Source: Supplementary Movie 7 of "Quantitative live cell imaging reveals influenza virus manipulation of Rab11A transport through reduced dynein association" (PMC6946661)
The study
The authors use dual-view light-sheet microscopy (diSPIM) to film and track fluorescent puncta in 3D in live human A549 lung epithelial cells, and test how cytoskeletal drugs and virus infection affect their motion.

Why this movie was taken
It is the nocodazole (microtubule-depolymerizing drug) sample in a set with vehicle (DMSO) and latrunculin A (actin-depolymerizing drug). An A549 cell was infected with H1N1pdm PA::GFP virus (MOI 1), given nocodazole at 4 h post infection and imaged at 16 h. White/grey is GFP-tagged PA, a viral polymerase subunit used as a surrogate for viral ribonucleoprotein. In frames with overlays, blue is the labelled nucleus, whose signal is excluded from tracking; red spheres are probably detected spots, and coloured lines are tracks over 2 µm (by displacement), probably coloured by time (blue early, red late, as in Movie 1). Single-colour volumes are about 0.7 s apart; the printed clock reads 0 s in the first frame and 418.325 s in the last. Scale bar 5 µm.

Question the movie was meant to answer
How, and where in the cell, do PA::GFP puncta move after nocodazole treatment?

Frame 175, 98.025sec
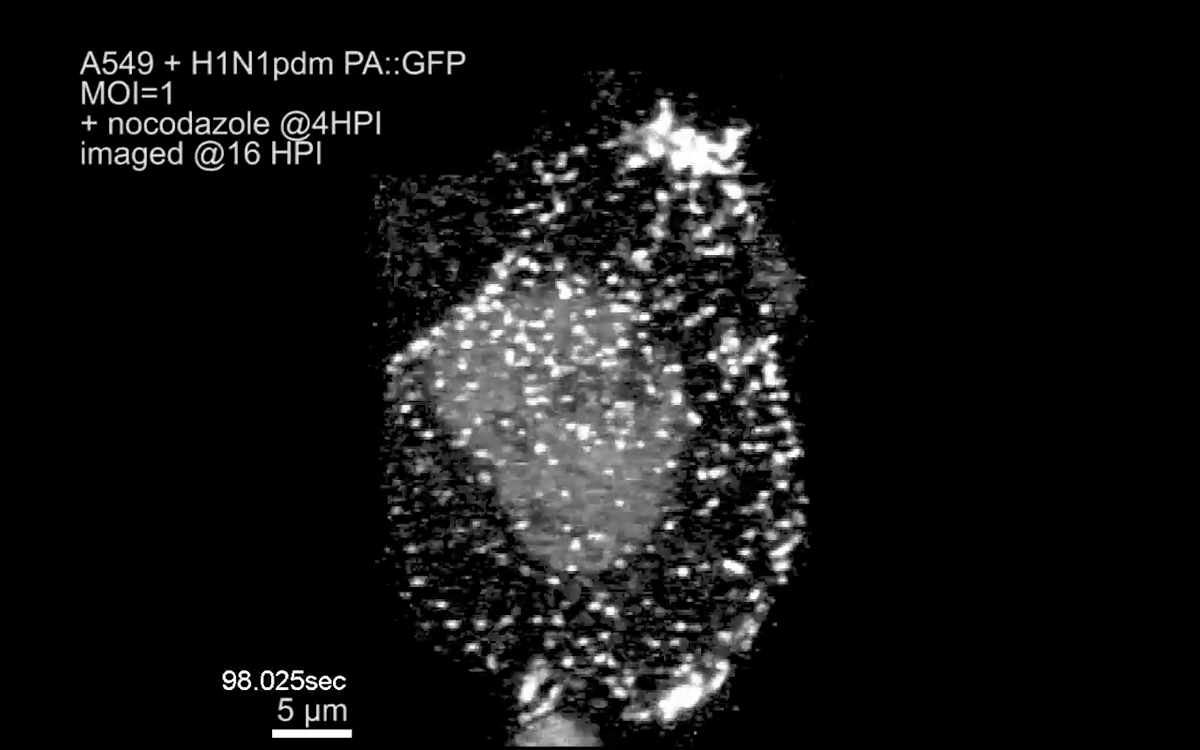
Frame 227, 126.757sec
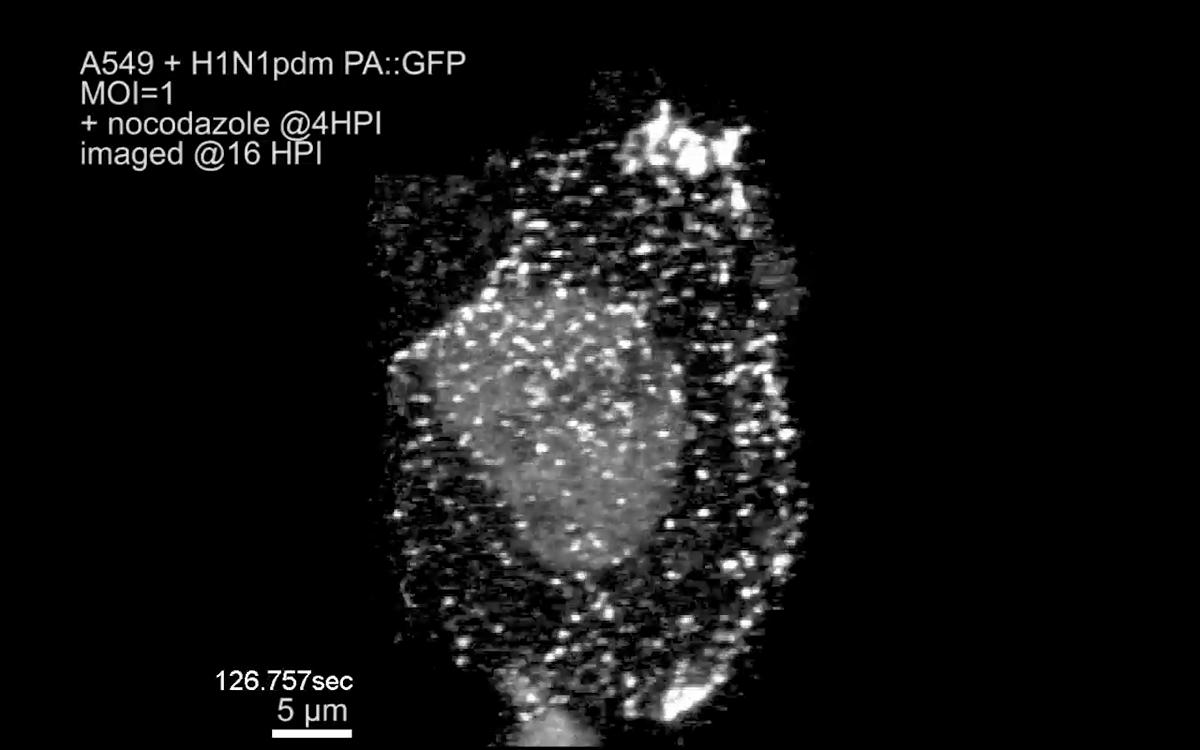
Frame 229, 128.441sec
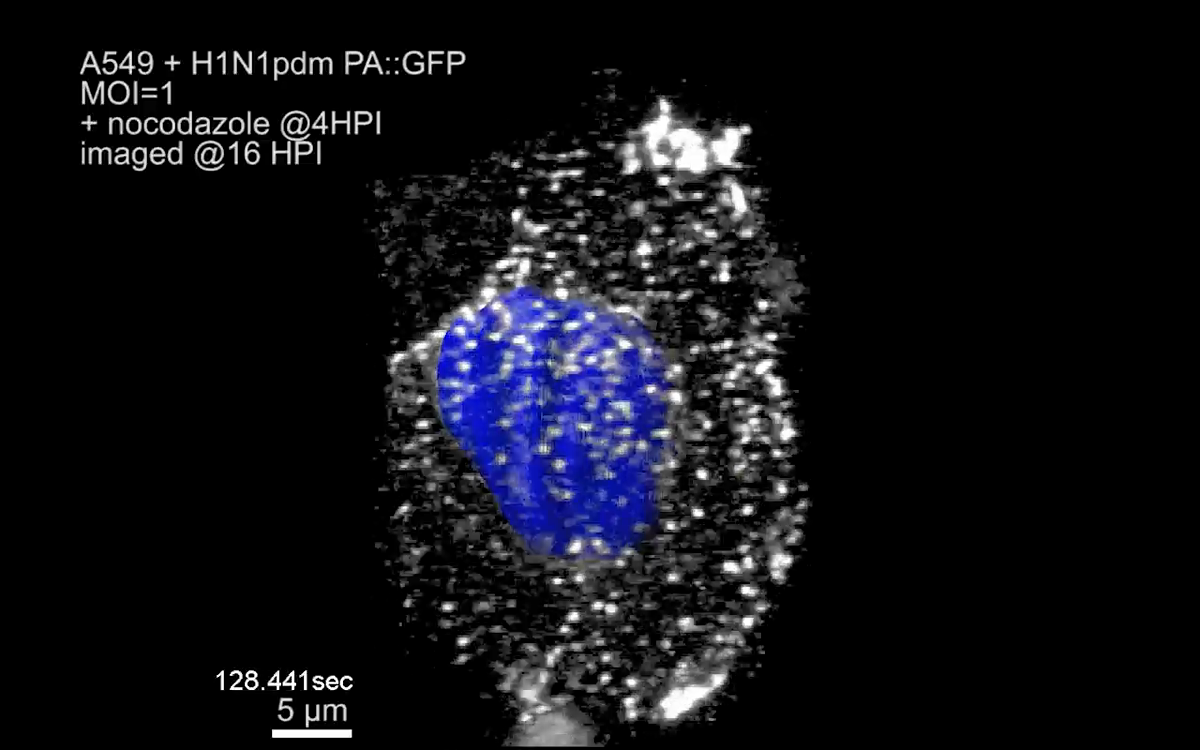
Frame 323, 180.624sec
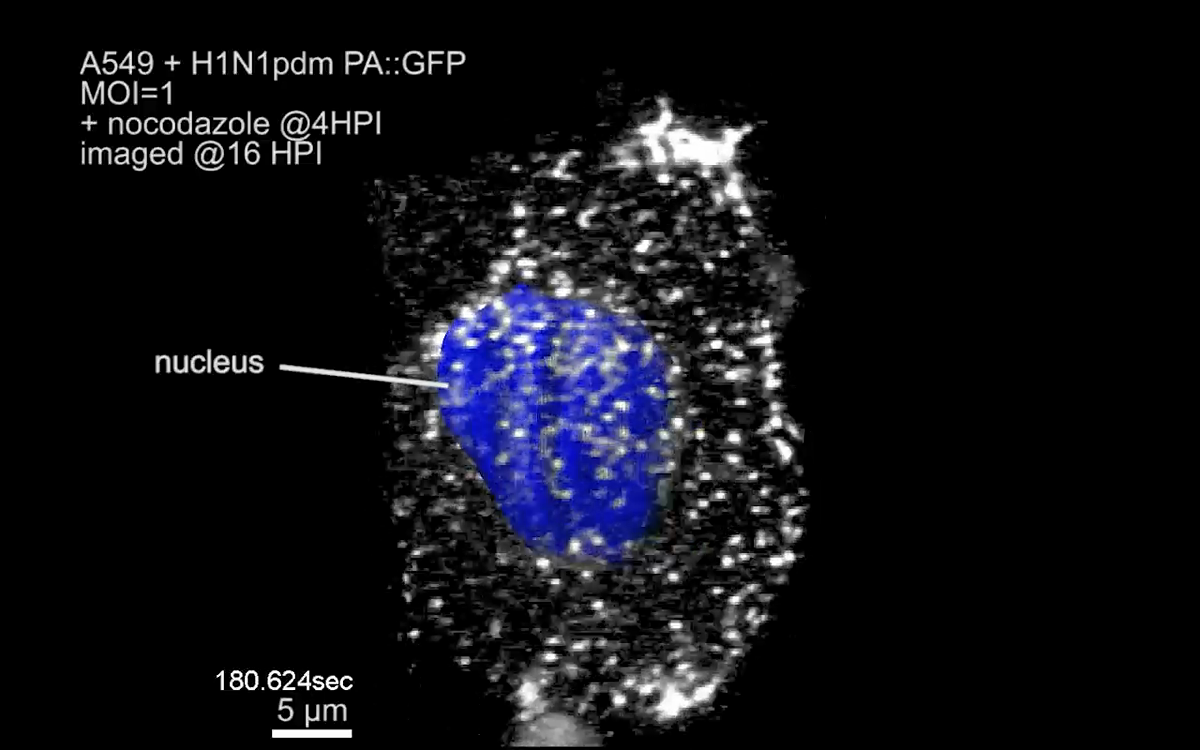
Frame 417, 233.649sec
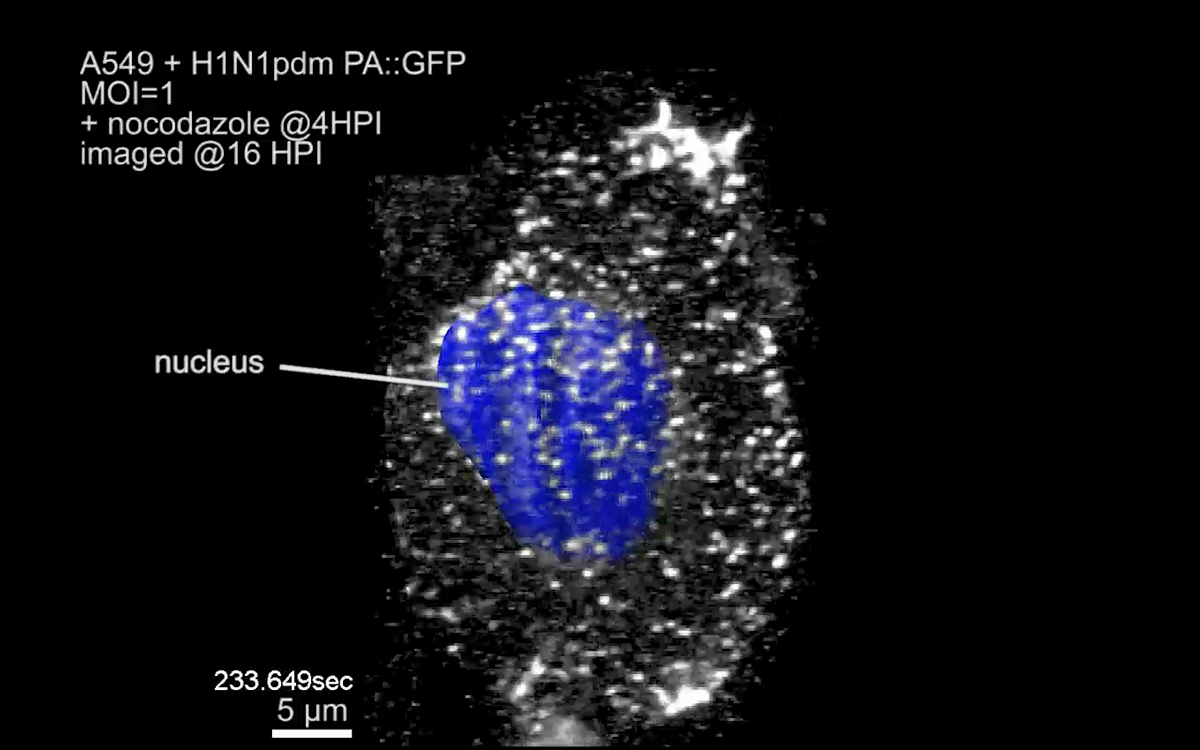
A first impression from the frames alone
A string of puncta re-forms repeatedly near the same nuclear corner, pointing away from the nucleus. Seen: rows of PA::GFP puncta rising from this corner appear around frames 107-150, 236-257, 321-364 and 449-475, with looser arrangements between. The notes treat the straight chain near 245 s and the earlier perinuclear strings as separate transient events. Together they look like repeated use of one place and a similar direction. Many of the 2 µm tracks later displayed are nearby, including some aligned the same way. Inference: a persistent but invisible linear scaffold may organise cargo here. Candidates are a surviving, nocodazole-resistant (for example acetylated) microtubule bundle, an actin cable, an ER sheet edge or a tubular Rab11A membrane. Chance alignment in a crowded projection is the main alternative.

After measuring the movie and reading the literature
The puncta string is the cell's edge
In the one cell filmed, the row of viral spots that seems to keep re-forming beside a corner of the nucleus lies along the edge of the cell and is there throughout, matching published reports that viral material gathers near the cell border when microtubules are removed.

The first reader saw rows of PA::GFP puncta rising repeatedly from one nuclear corner and suggested a hidden, nocodazole-resistant scaffold. What cannot be tested comes first: this is one cell in one fixed projection, with no depth and no actin, tubulin, ER or Rab11A label. The rows are really in the frames named, but they neither come and go as a unit nor point to a separate structure.

Averaging the movie answers most of the question. One bent band appears in 7 of 7 time windows, including the first, before the claimed start. In the averaged whole cell it is the left outline, which skirts the nuclear corner and climbs towards the large cortical patch. A line 2.8 µm further out has no bright signal; the band has 47% occupancy and the unrelated right margin 46%. Occupancy is the same in frames said to show the string and in the later frames said to show it loosened (0.483 each).

Do puncta line up from the corner more than they should? The best 6.6 µm ray held 6.33 puncta, against 6.48 when positions were shuffled along the margin and 5.95 when shuffled freely; 2 of 117 frames passed the 95% line. The test has limits: seven injected puncta were detected in 85% of frames, five in 33%, three never. Short chains remain possible.

Brightness peaks 1-1.5 µm inside two of two margins measured in this cell. The same method finds a band at two of two margins in the nocodazole Rab11A cell and none at two of two margins in the DMSO PA::GFP cell. One cell per condition cannot prove the drug is the cause, but the paper's Supplementary Fig. 6 agrees: after nocodazole, PA::GFP puncta run along cell borders beside cortical actin, one line close to a nucleus. Elsewhere it is reported that nocodazole brings influenza inclusions close to the plasma membrane (PMC6456594; PMC10695400). One older paper instead reports dispersal in the cytoplasm (PMC3120830).

Some measurements go against a simple reading. The number of bright puncta is flat over the outer 2.5 µm here, so a sharp cortical layer is not shown. Puncta on the band are somewhat stiller than on the right margin, though the difference shrinks when the nuclear end is separated. Tubulin signal follows some borders after nocodazole in Rab11A cells, so a surviving bundle is unlikely but not excluded. Whether actin, membrane or stacking on a steep side wall makes the band is untested. I score the finding low.

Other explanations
1. Chance alignment in a crowded projection (about 75% as the reason particular frames look like straight chains; compatible with the main explanation). For: ray counts equal the shuffled nulls. Against: does not explain the persistent band; test detects 5 aligned extra puncta only 33% of the time. 2. Surviving or acetylated microtubule bundle (about 4%). For: a fixed line; some tubulin signal follows cell borders in the nocodazole row of Supplementary Fig. 3 (Rab11A cells). Against: puncta on it are mostly near-stationary; the legends claim complete depolymerization; no acetylated-tubulin stain exists. 3. Cortical actin cable at the margin (about 25% as a contributor; overlaps with the main explanation). For: actin lines coincide with PA::GFP border lines in Supplementary Fig. 6. Against: no actin channel in this movie. 4. ER sheet edge or Rab11A tubule (about 5%). For: vRNPs on remodelled ER (PMC5680169). Against: not needed for a line on the cell boundary; untestable here. 5. Crop or display artefact (about 4%). The cropped haze at left has straight edges; the band is curved and lies away from them.

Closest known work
PMC6456594 (opened, passages), nearest: live IAV-infected cells including a PA-GFP virus; nocodazole added at 4 h p.i.; viral inclusions 'localized close to the plasma membrane', with fewer fusions and fissions. Same accumulation; differs in not describing strings or a nuclear corner. PMC10695400 (opened, passages): PA-mNeonGreen inclusions in nocodazole become large, accumulate near the plasma membrane, move less. PMC5599730 (opened, passages): same group; Rab11A-GFP goes to the plasma membrane in nocodazole, NP less so. PMC5680169 (opened, passages): vRNPs on tubulated ER up to the plasma membrane. PMC3120830 (opened, passages): vRNPs along microtubules; nocodazole disperses them in the cytoplasm, which does not match margin accumulation. Left as new: only the detail that the margin line touches the nucleus in this one cell, which is geometry. 5 searches returned no report of a nocodazole-resistant line from a nuclear corner.

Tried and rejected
Ray-count test with two nulls and injected positive controls: no excess, low power below about 7 aligned puncta. Claimed against unclaimed frames: no difference in ray count or occupancy. Idea that this band is far more static than others: weakened once split from the nuclear end. Same brightness-by-depth method in Movies 4 and 6: band with nocodazole, flat with DMSO, one cell each and hand-chosen margins. First spot threshold was too low and picked up background outside the cell, and the automatic cell mask failed at lower left; replaced by a higher threshold and a hand-traced local margin. First run of the string test returned no output and was rerun on alternate kept frames. Kymograph axes in a check used 15 px/µm; the bar gives 16.

